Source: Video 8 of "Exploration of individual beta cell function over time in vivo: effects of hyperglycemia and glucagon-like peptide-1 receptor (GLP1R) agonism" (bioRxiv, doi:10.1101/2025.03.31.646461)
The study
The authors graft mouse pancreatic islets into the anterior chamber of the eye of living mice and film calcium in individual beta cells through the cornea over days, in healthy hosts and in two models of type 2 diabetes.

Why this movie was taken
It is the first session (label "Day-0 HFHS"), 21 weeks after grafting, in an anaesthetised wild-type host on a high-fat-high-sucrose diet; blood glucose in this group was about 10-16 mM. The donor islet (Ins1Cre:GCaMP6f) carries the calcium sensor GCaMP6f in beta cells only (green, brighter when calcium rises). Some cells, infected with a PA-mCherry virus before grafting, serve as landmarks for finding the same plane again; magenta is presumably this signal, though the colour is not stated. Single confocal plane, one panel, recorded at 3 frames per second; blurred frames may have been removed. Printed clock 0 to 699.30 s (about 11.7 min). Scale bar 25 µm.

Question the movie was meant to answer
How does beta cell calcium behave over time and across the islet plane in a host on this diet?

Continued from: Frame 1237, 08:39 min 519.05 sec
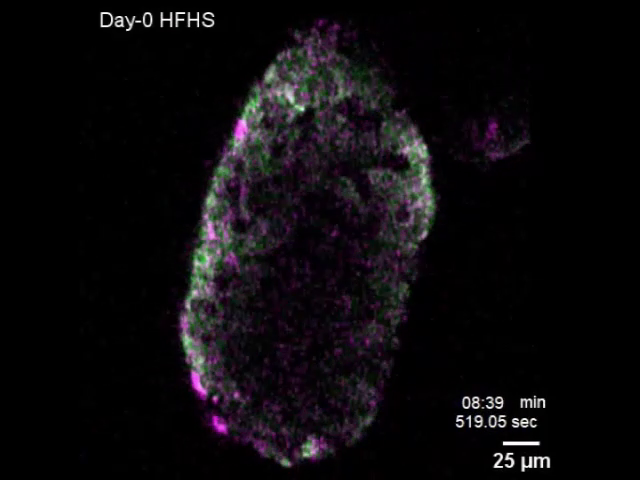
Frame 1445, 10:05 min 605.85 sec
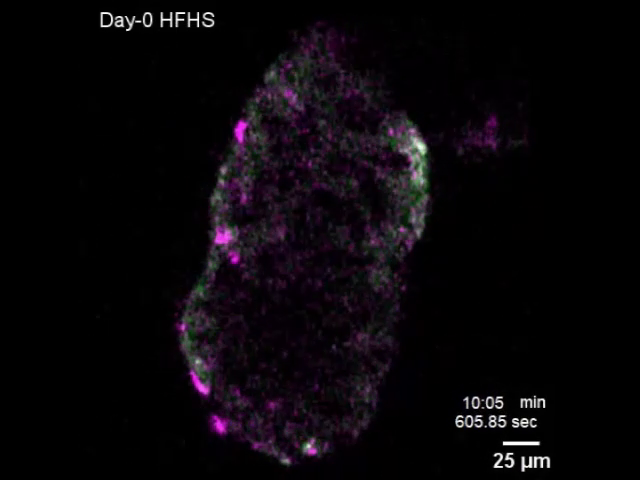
The beta cells keep firing calcium waves, cresting near 520, 536, 559, 572 and 592 s, 13-23 s apart, with troughs near 530, 548, 584 and 603 s. The left rim usually leads: it fires at about 532 and 551 s, and the right shoulder follows two to three seconds later. Near 567-577 s the two sides pulse within about a second of each other, while the upper left patch joins only at 572 s and the shoulder peaks twice, a loosely coupled, drawn-out event. At 585 s the lead moves to the lower right flank, and the front reaches the right shoulder by 587 s, the upper pole by 589 s and the left flank by 591 s.

These are the largest and most regular waves since the start of the recording, yet the regions rise in turn and not together. The shift of brightness between flanks is wave travel. At 606 s the next wave has just begun at the right shoulder, while the left flank is still in its trough.

A spot in the upper left patch, bright in both channels at 519 s, looks PA-mCherry-dominated at 548 and 606 s. Both are local troughs, so falling calcium in a doubly labelled cell or its neighbours probably unmasks the marker. The lower core stays dim throughout.

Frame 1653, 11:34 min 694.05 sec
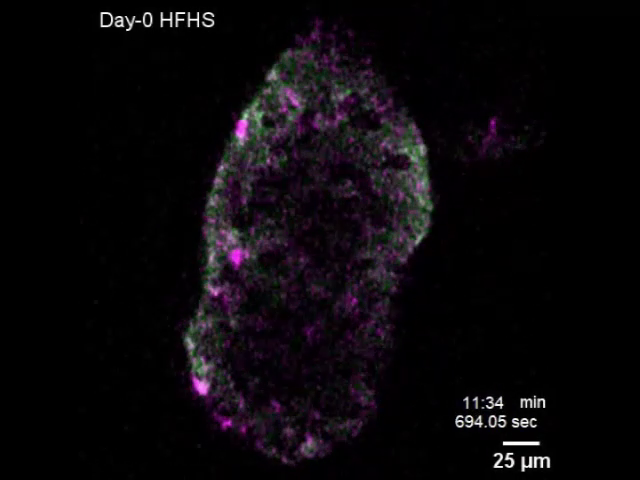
The beta cells send three clear calcium waves across the upper islet, and begin a fourth. The first starts at the right shoulder at 605-606 s, reaches the upper pole at 609 s, the upper left patch at 610 s, the left flank at 613 s and the lower left rim at 615 s. The second starts at the shoulder and lower right flank at 629 s, passes the upper pole at 631 s, pauses for about 4 s, and only then enters the upper left patch and left flank at 635-636 s. A front that hesitates and then breaks through suggests poorly coupled or less excitable cells near the upper pole. These crossings take 6-8 s, against about 3 s for the waves near 403 and 470 s.

The third, at 659-666 s, is weaker: both flanks fire within a second or two, the lower rim follows, and less than half of the visible islet joins. The plane is then silent from about 670 to 688 s, longer than after the earlier waves here. At 689 s the lower left rim starts the next rise, the left flank follows at 690-691 s, and the right shoulder fires at 692.5 s.

Gaps and landmarks hold position as the fronts pass, so the flanks' separate brightening is calcium travelling between them, not a tilting plane.

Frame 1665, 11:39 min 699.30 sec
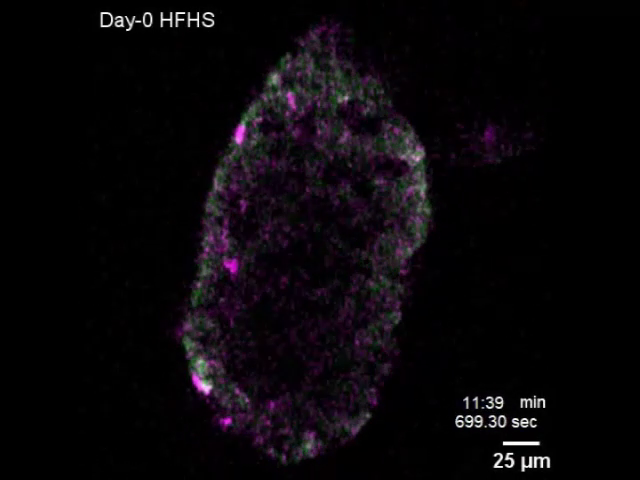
The beta cells end the recording part-way through a calcium wave. Both flanks are already bright at 694 s, the upper left patch strengthens by about 695-696 s, and the right shoulder is brightest at 697.5 s. By 699.3 s the upper half is falling again, while the lower left rim, where this wave began, still holds some signal. The rise and fall last several seconds, as in the preceding waves, and follow the same regional pattern, so calcium explains them. The indented waist at 697.5 s is a brief displacement on top, and the left-flank PA-mCherry landmark blurs and sharpens within a second for the same reason.

The lower core and much of the lower right flank again contribute little. The last frame is dim because it lies near the end of a wave, not because the sensor has faded: the shoulder's crest here is close to those of the preceding minutes.

Across nearly 12 minutes, this islet therefore passes from a sustained raised phase to silence and then to repeated, regional waves that travel around the rim and often fail to recruit the whole plane. Gap-junction coupling is still enough to carry a front. This session alone cannot attribute the incomplete spread to the diet.

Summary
In this grafted islet, beta cells convert glucose metabolism into ATP, K-ATP closure, depolarisation and calcium entry that drives insulin release, and gap junctions let neighbours fire in sequence. The recording passes through three states. Until about 80-110 s the cells hold a sustained raised calcium level, climbing slowly at the right shoulder. GCaMP6f then falls, first at the lower pole (half-fall near 105 s), then on the left (about 120 s) and last at the right shoulder (about 132 s), and the islet is nearly silent by 190-228 s. From 230 s on it fires more than twenty calcium waves, about 10-17 s apart at 270-385 s, sparser at 390-490 s, and 13-31 s apart later. Fronts travel around the rim at tens of micrometres per second, for example from the right shoulder (629 s) over the upper pole (631 s) to the left flank (636 s). Gaps and landmark cells hold their places as fronts pass, so these are calcium waves; single-frame jumps, such as the waist at 70 s, are tissue motion. Later crests argue against bleaching as the cause of the fall.

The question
The movie answers the question largely. Over time, calcium moves from plateau to silence to repeated pulses lasting several seconds in each region. Across the plane, the pulses are waves, not simultaneous flashes: crossing the upper half takes about 1-8 s, and the share of the visible islet recruited varies from about a quarter (443 s) to about nine tenths (384, 536 s). Some waves fail part-way (230, 373 s) and one hesitates before breaking through (631-635 s). The starting site changes between right shoulder, left rim and lower right flank. The lower core stays dim, so its cells may be quiet, poorly lit or at a different depth. A chow-fed host in the same series also shows brief, partly recruiting waves, a raised phase of roughly 80 s and a long silence, so one islet per diet cannot show that the incomplete spread comes from the diet.

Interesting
First, the wave origin moves: lower right flank at 401 s, left rim at 493 and 514 s, right shoulder at 606 s. Leading cells in other islets are also peripheral and change over time (PMC11820133), but a single plane may hide a leader above or below it. Confidence is high that the origin moves in this plane, low for the whole islet; fast volume imaging would test it.

Second, bent channels about 8-9 µm wide and up to 60 µm long persist all through the recording and are probably capillaries, while the upper gap, about 30 by 18 µm, could be a dilated vessel, a branch point or non-beta cells. Confidence is moderate for capillaries and low for the wide gap. Injected fluorescent dextran, followed by glucagon and somatostatin staining, would separate these.

Third, tissue beside the right shoulder carries GCaMP6f-like signal that falls about sixfold when the islet goes silent and partly returns during the waves. This fits a fragment of graft with beta cells better than autofluorescent host tissue, though light scattered from the shoulder could contribute. Confidence is moderate; insulin staining and spectral imaging would distinguish them.

